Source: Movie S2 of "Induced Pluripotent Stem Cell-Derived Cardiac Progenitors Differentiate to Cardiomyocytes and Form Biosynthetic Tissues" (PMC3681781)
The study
The authors reprogram mouse embryonic fibroblasts into induced pluripotent stem (iPS) cells, differentiate them, select cardiac progenitors, and test what these cells become and how they perform in flat cultures and in engineered 3D tissues.

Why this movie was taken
It is part of the basic description of flat cultures made from selected progenitors. The iPS line carries two constructs: an Nkx2-5 cardiac enhancer driving puromycin resistance, used to select progenitors, and a Myh6 promoter driving red fluorescent protein, used to mark cardiomyocytes. Cells were selected in puromycin for 2 days, enzymatically dissociated to single cells and plated; the methods describe fibronectin-coated surfaces. Single panel. The red signal is most likely the Myh6-driven reporter, though neither caption nor frames say so. Black side bars are borders, not sample. Culture age at filming, frame interval and scale are not given. About half the frames are duplicates, and the first frame looks blocky, probably from compression.

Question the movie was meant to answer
How are the plated cells arranged, and what, if anything, do they do during the recording?

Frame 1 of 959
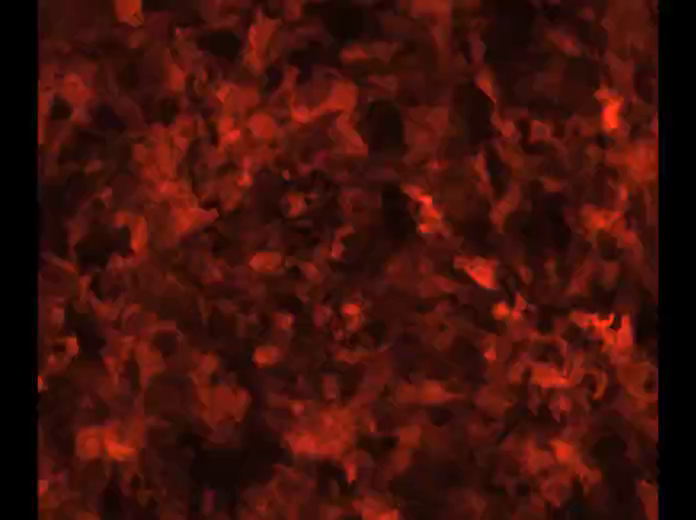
These cells are the descendants of Nkx2-5 enhancer-active progenitors that survived puromycin, were separated into single cells and resettled on a surface, probably fibronectin. In the embryo, Nkx2-5-expressing progenitors can form cardiomyocytes, and some can also form smooth muscle or endothelial cells. Those that commit to working muscle switch on Myh6, which encodes the alpha-myosin heavy chain of the sarcomere, so the reporter, if that is the signal here, marks cells that have taken the muscle path. Cardiomyocytes in general contract when an action potential lets in calcium and triggers more calcium release from internal stores; gap junctions pass the excitation on, and adherens junctions and desmosomes pass on the force. The recording asks whether cells plated singly have rebuilt such a connected tissue.

At this moment the cells form a crowded, nearly continuous layer, with reporter-positive cells packed side by side and no common alignment. Most of the layer expresses the reporter, but a few scattered cells are much brighter, probably reflecting differences in promoter activity, maturity or cell thickness. The dark patches could be bare substrate or reporter-negative cells, and compression blurs the cell borders too much to judge individual shapes. One still frame cannot show contraction or electrical coupling.

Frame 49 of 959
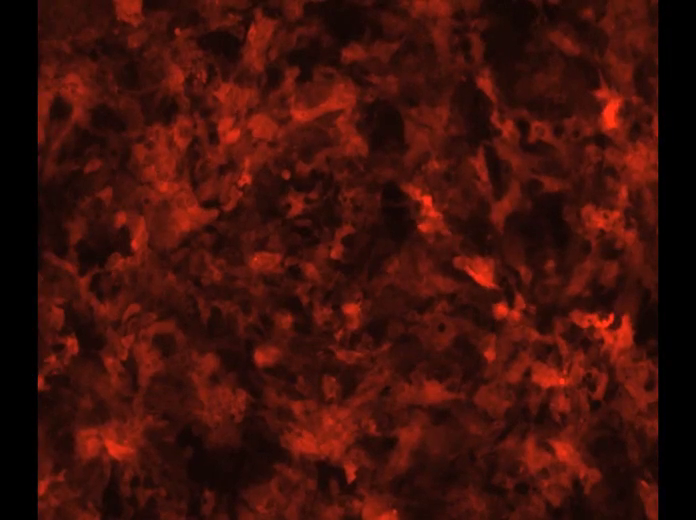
The layer beats. Twice in this interval, near frame 10 and again at about frame 45, cells across the whole field jerk to one side and are back in place within about ten frames. The bright wedge-shaped reporter-positive cell moves most, toward the slit-like gap, by about a tenth of its length; most other cells move about a fiftieth of that length. Neighbouring regions move in different directions, so this is contraction within the layer and not a shift of the dish. The first beat is partly hidden by the poor opening frames. Descendants of the selected progenitors therefore have working sarcomeres and something that triggers them. The steady reporter brightness is no contradiction, because a promoter-driven protein reports gene expression built up over hours to days, not the calcium rise of each beat.

The sharper detail now shows irregular or spindle-shaped cells, some with slender extensions between neighbours. Such close contact gives junctions a place to form, and motion this widespread suggests that the cells share a trigger. By the end of the interval the cells have returned to rest. The dark patches persist, and could be reporter-negative cells or bare substrate.

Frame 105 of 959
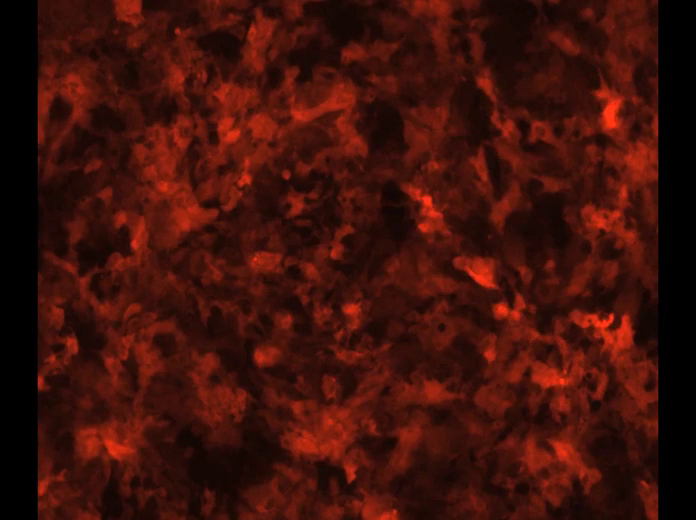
The layer beats once more, at about frame 83, some 38 frames after the previous beat. The same cells move in the same directions: the wedge-shaped cell is drawn toward the slit, the paired bright cells beyond its tip shift less, and all are nearly back by frame 87. A repeated interval and a repeated pattern fit a pacemaking source that re-excites the same tissue, which in cardiomyocytes means spontaneous depolarisation, calcium release and sarcomere shortening.

The return to the starting position shows that the cells stay attached and recoil when they relax, probably helped by the stretched matrix and neighbours. Contacts and outlines are otherwise unchanged, which fits a settled layer rather than one still migrating. Small dark spots within some reporter-positive areas could be vacuoles, nuclei with less reporter, or tiny gaps between cells; this signal cannot separate them.

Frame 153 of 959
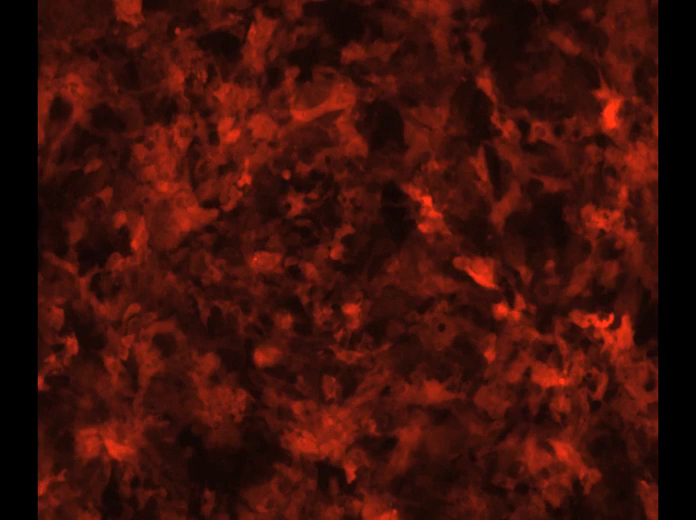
One beat passes through the layer, at about frames 119-124, and its start hints at an order. Cells on the slit's side of the layer begin to shift first, while cells in the far corner beyond the wedge are at first displaced slightly the opposite way; a moment later the whole layer is displaced. A region still relaxed would be stretched in this way by earlier neighbours, so the cells are mechanically joined. Excitation spreading from a source on the slit's side is a natural reading, but in human iPS-derived cardiomyocyte sheets the order of contraction did not always follow the order of excitation (PMC7511828).

The slit is carried along with its bordering cells, with no consistent change in its size. Between beats its outline and the bright cells' contacts hold. The small, round dark spot inside one reporter-positive area also persists, so it is a stable structure. A freely diffusing fluorescent protein usually enters the nucleus, which makes a vacuole or a small hole through the layer somewhat more likely than a nucleus, though the reporter's localisation is not given.

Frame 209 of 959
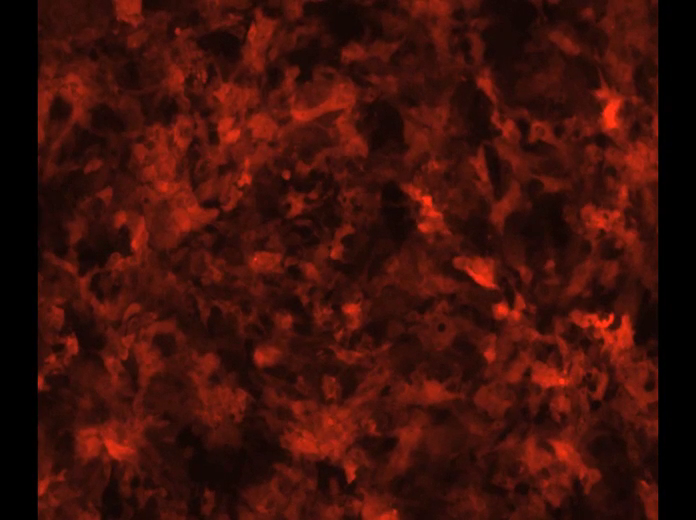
The layer beats twice, at about frames 155 and 187, so the spacing of 32-34 frames is slightly shorter than before. The second beat is caught while it is spreading: cells on the slit's side are almost fully displaced, the wedge-shaped cell is about two-thirds of the way, and cells in the far corner have hardly started or are pulled the wrong way. After the first beat the order is kept in relaxation, with those late cells still displaced when the early ones have nearly returned. The delay between the two groups is therefore real, although the cells cannot be ranked finely at this sampling.

The rims of the broad dark patch move with the cells around it and return. Bare substrate with cells tethered at its edge, or reporter-negative cells carried passively, could both do this, and the signal cannot tell them apart.

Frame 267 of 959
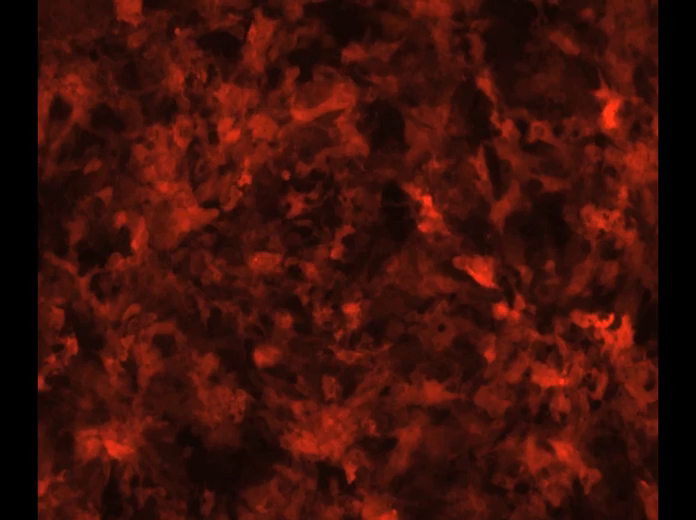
The layer beats twice more, at about frames 225 and 263, each some 38 frames after the last. By frame 267 the second beat is mostly over, and only the late-moving cells are still clearly displaced.

The cells' packing shapes the movement. With no common alignment, neighbouring groups pull toward or away from one another, so areas about a cell across are compressed by up to roughly 5% while others are stretched by as much, and the field as a whole hardly shifts. Much of the force is thus spent inside the layer, between cells and against the surface, which explains why each beat is small. A sheet organised like this can beat in a common rhythm without producing a useful net pull; aligned cells would add their forces in one direction. The measured motion does not show which cells generate force and which are dragged.

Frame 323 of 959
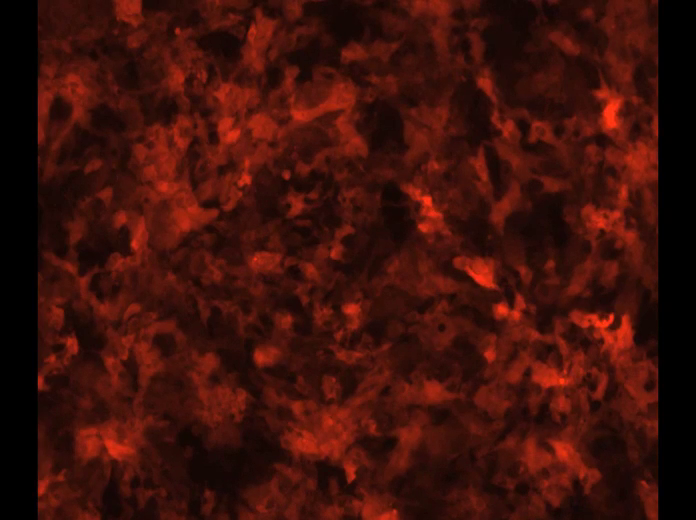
The layer rests, and the next beat is overdue. Earlier beats came every 32-38 frames, so one was expected near frame 300, but the wedge-shaped cell, the small bright cells beside it and the cells around the slit hold still after recovering from the last beat. No group keeps twitching by itself, which is what independently beating cells would be expected to do, so the silence is shared.

The contractile machinery was working moments ago and the cells have not rounded up, so a missing trigger is the likelier reason. The pacemaking cells may have stopped firing for a while, or may still be firing while their impulse fails to enter this field, for example at a weak connection through reporter-negative cells. Cells that are excited but fail to release enough calcium are also possible. A voltage or calcium signal would be needed to choose.

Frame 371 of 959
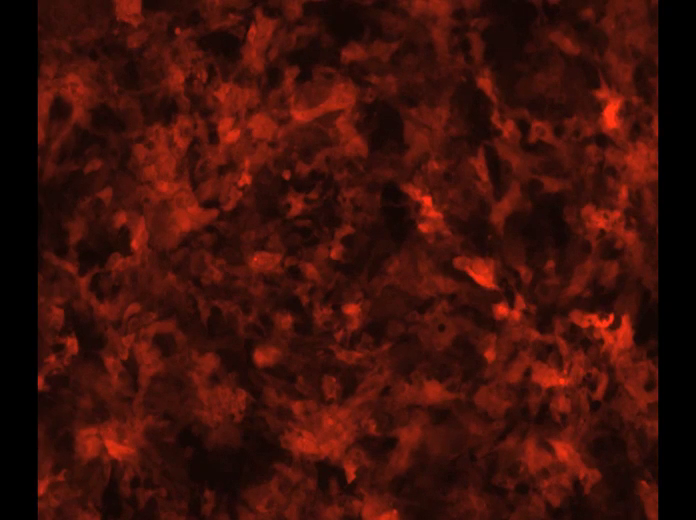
The pause goes on: a second expected beat, near frame 336, also fails to appear. The wedge-shaped reporter-positive cell, the paired bright cells beyond its tip and cells across the rest of the layer stay at rest, with no displacement larger than about a twentieth of an ordinary beat. Weak beats too small to notice by eye are therefore unlikely. The reporter keeps fading very slowly through the pause, as before, which suggests that the recording went on and the cells really stopped.

All regions fall silent together. In other cultures, cardiomyocytes without working gap junctions can each beat at their own rate, and some of those should still be twitching. Shared silence therefore supports a common trigger for the cells in this field, though it cannot say whether that trigger stopped or was blocked on the way. The cells keep their contacts and outlines, so detachment or overt injury is not the cause.

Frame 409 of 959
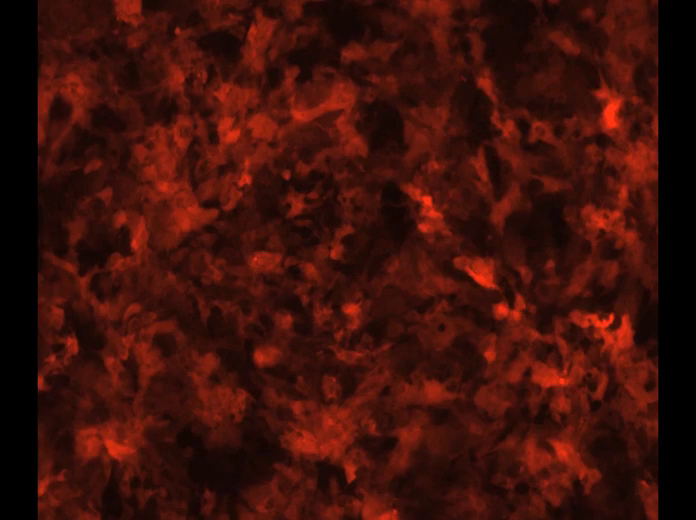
Beating resumes at about frame 373, some 110 frames after the last beat, or close to three ordinary cycles. The whole layer moves at once again, with the wedge-shaped cell drawn toward the slit in the same direction and by nearly the same amount as before. The pause therefore left the layer's contacts and contractile strength intact.

A gap near a whole number of cycles is what a pacemaker that kept firing while two impulses were blocked would give. A pacemaker that stopped and restarted could match it by chance, since single intervals vary by several frames. This beat is slightly larger than those before the pause. Cardiac muscle can contract more strongly after a rest because the internal calcium stores have had longer to fill, but the difference is small and could come from catching this beat nearer its peak. Reporter brightness does not follow the beat, as expected for a marker of expression.

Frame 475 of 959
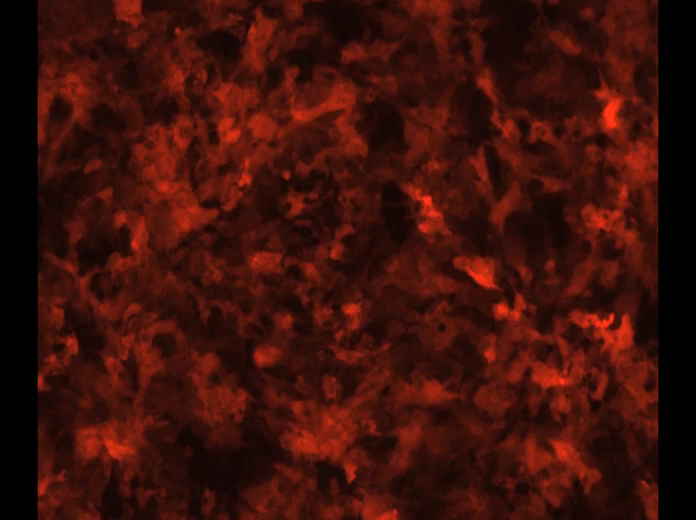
The layer is back in rhythm, with beats at about frames 411 and 443, 38 and 32 frames after the ones before. The second is caught partway: cells on the slit's side are well displaced, the wedge-shaped cell less than halfway, and the far corner is still being pulled the opposite way before it follows. This is the same order as before the pause, so the impulse or contraction enters the field from the same side, and the pause probably did not hand control to a new site within view.

The cells also argue against overt damage. In other cultures, dying or calcium-overloaded cardiomyocytes typically bleb, round up or shorten into hypercontracture, whereas these keep their extensions, relax fully between beats and hold their reporter. Transient stress from the excitation light could still have contributed to the pause without changing cell shape.

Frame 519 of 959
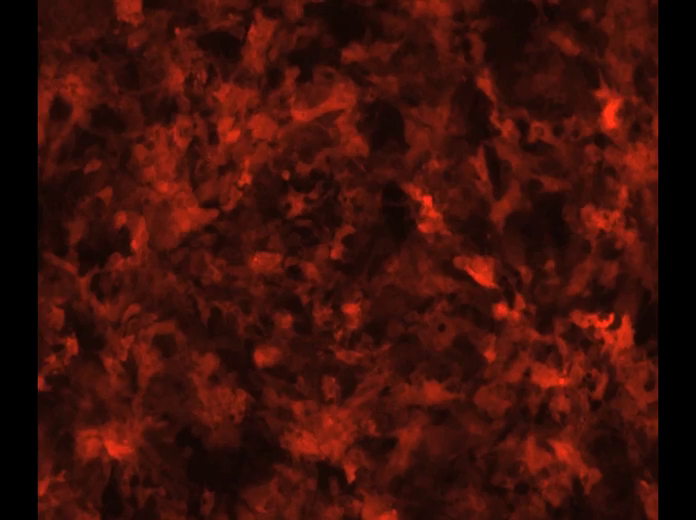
Two more beats cross the layer, at about frames 477 and 515, 34 and 38 frames after the ones before. At the first the cells on the slit's side lead and the far corner lags once more. At frame 519 the second is ending.

A self-sustained rhythm needs no separate pacemaker tissue in young cells of this kind. Mouse stem-cell-derived cardiomyocytes beat spontaneously and have little of the inward-rectifier potassium current that holds adult working muscle at rest (PMC4575154), so pacemaker currents and calcium cycling can bring the membrane to threshold. Which of these drives the beat here is not measured. In coupled cultured cardiomyocytes the cells with the steadiest rhythm, not always the fastest, can set the pace (PMC5684290), so the leading region need not contain the fastest cells.

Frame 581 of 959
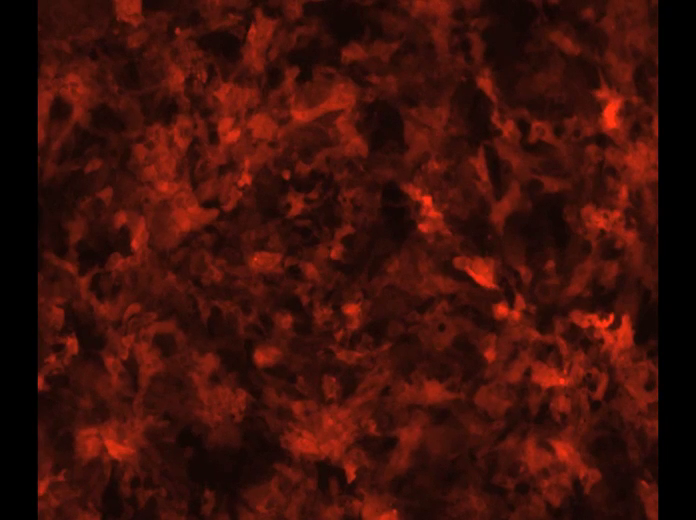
One beat occurs, at about frame 549, 34 frames after the previous one. It appears near its peak, then partly relaxed, and is over by about frame 557. During relaxation the far corner, which starts late, also stays displaced longest, so the delay is carried through the whole contraction rather than only its start.

The beat is brief compared with the rest that follows: the cells are displaced for roughly eight frames and still for the remaining 26 or so. In cardiomyocytes generally, relaxation depends on pumping calcium back into the internal stores and out of the cell, and the quick, complete return here suggests that this clearance works. The frame interval is not given, so neither the beat rate nor the twitch duration can be stated in seconds.

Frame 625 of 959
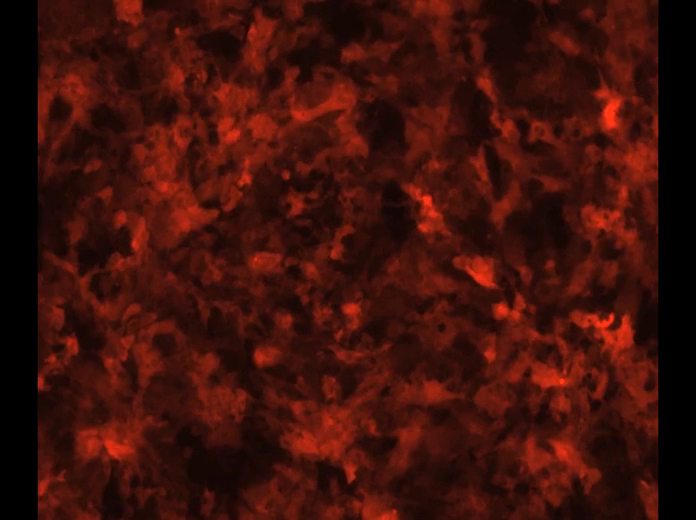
The layer beats twice, at about frames 583 and 621, 34 and 38 frames after the ones before. The first is again seen while spreading from the slit's side, with the far corner pulled the opposite way at first; by frame 625 the second has almost finished.

At a full beat the wedge-shaped reporter-positive area becomes about 3% shorter along its length and about 3% wider, while its area stays the same. That fits a muscle cell shortening as it is carried along, though neighbours squeezing it would look similar. Myh6 promoter activity alone would show only that these cells make a muscle gene product. The movement adds that some of them have working sarcomeres, calcium release and membrane excitation, without showing that every reporter-positive cell does.

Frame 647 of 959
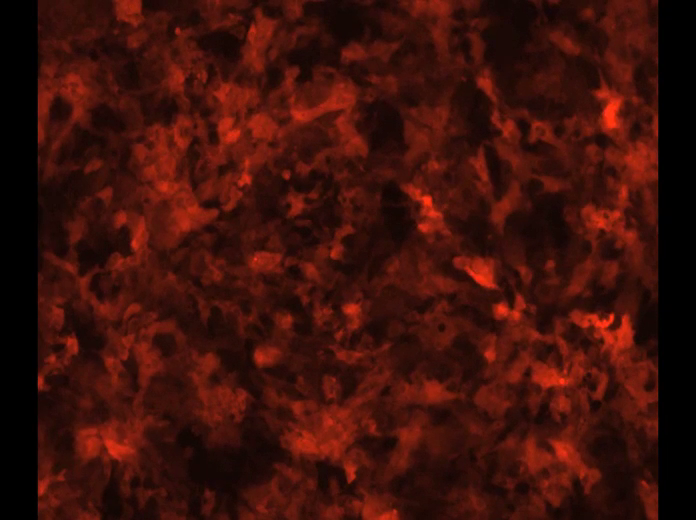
The layer rests between two beats. The cells have returned from the last contraction, and the wedge-shaped reporter-positive cell, the pair beyond its tip and the elongated cells beside the slit hold their places throughout this short interval, which is shorter than one usual cycle. No beat was due, so this stillness is ordinary relaxation and not another pause.

In cardiomyocytes generally, this is when calcium returns to the internal stores and the pacemaking cells drift back toward threshold. The fine dark detail sharpens slowly as the cells rest. It has softened after earlier beats and recovered before the next, which points to the video encoding catching up after movement rather than to any change in the cells.

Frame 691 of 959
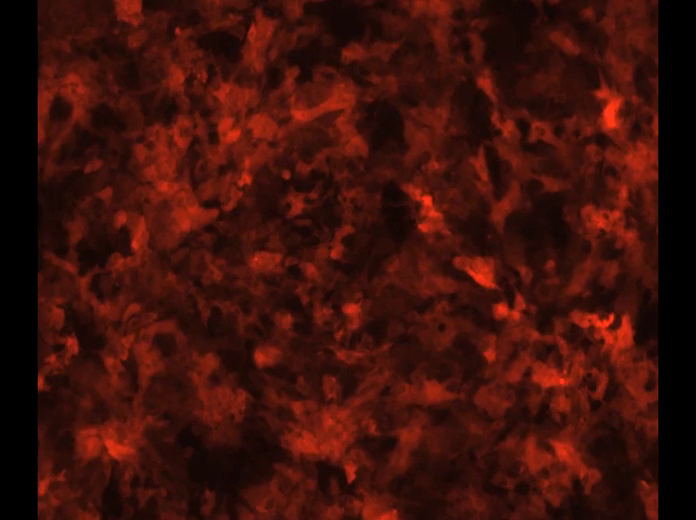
The layer beats twice, at about frames 649 and 683. The first comes only 28 frames after its predecessor, the shortest interval so far, and the second 34 frames later, so the rhythm is fairly regular but not clock-like. Such variation is expected of cells that reach threshold by themselves and makes fixed-rate electrical pacing unlikely; no stimulus is mentioned.

The early beat has the same directions and nearly the same size as the others, so it looks like a normal beat arriving sooner and not an extra beat from a new site. The slit and its bordering elongated cells are carried together and return, with no consistent narrowing, so those cells are displaced more than they visibly pull the gap closed. By frame 691 the layer is back at rest.

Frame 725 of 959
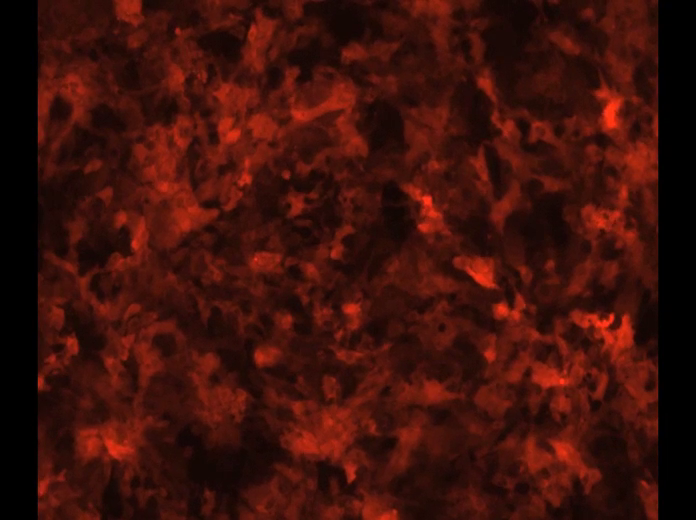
The layer beats once, at about frame 717, 34 frames after the previous beat. The wedge-shaped cell is again pulled toward the slit, the bright cells across the broad dark patch shift by a smaller amount, and all are nearly back within about four frames.

Movement occurs at the same moment in regions far apart, including dim cells as well as bright ones, and distance moved is only weakly related to reporter brightness. Bright cells are therefore not simply the strong ones: dim cells may contract as well, or may be dragged by neighbours. Many regions beating together on one rhythm is what an electrically coupled layer does. Mechanical pulling alone could move nearby cells, but it explains less easily why distant regions, moving in different directions, keep time.

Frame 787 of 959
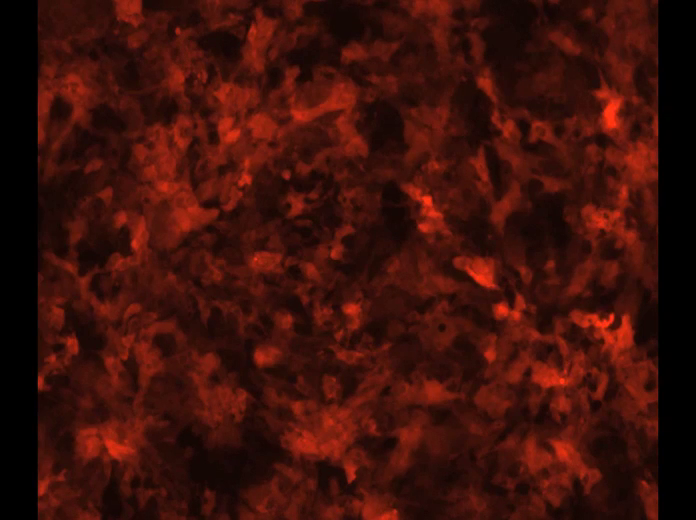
The layer beats once, at about frame 751, 34 frames after the previous beat, and this beat is caught at its very start. Cells on the slit's side are about halfway displaced and the wedge-shaped cell about a quarter, while the far corner is shifted the opposite way by about a fifth of its later movement. It then reverses and joins the beat.

This early backward shift has appeared in the same place in other beats caught at their start. It is best explained by stretching: cells that are still relaxed are pulled by neighbours that have begun to shorten, then shorten in turn. In the heart, late-activated muscle is stretched in the same way. The order therefore shows force passing between regions and suggests that excitation spreads, but only voltage or calcium imaging could prove the electrical path.

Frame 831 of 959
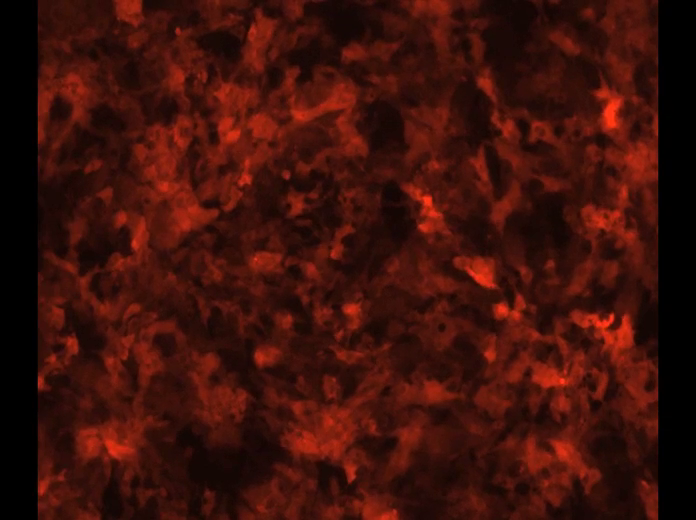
The layer beats twice, at about frames 789 and 821, 38 and 32 frames after the ones before. Both carry the wedge-shaped cell toward the slit and let it return, and by frame 831 the layer is at rest. Sharper or softer detail along the slit and other gaps follows the beats and reflects video encoding after movement.

The rhythm has held since the pause under continued illumination. The reporter has faded by only about 3% since the opening, with no progressive loss of beat size beyond what partly captured beats would give. Heavy bleaching or cumulative light damage is therefore unlikely over this recording so far, although a transient effect of light on the pacemaking cells cannot be excluded as a cause of the earlier silence.

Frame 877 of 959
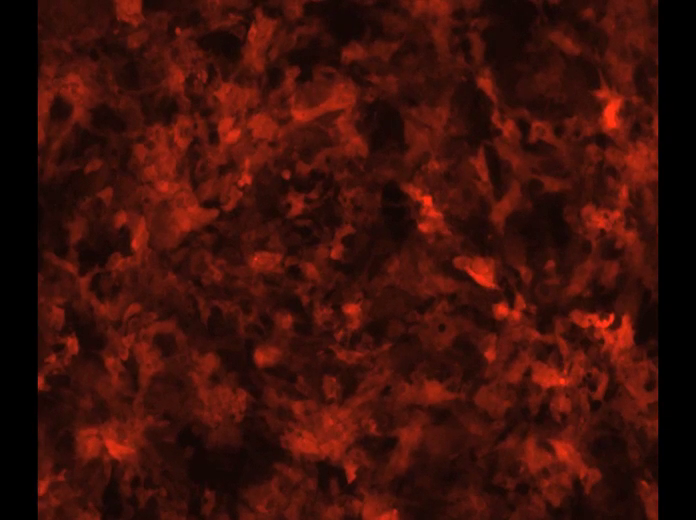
The layer beats once, at about frame 855, 34 frames after the previous beat, and relaxes by about frame 863. The cells lining the slit, the bright cells across the broad dark patch and the pair beyond the wedge's tip all move and return, so the attachments survive each pull.

As the layer rests, the wedge shows a curved boundary inside it, separating a rounded part from its brighter lower edge. The same boundary is present in earlier resting frames, so it is a lasting structure and not a change of shape. It could mark the nuclear region, or two muscle-lineage cells overlapping or pressed together, so the wedge may not be a single cell. If it is two, their close contact would offer a site for junctions, but this signal cannot show them.

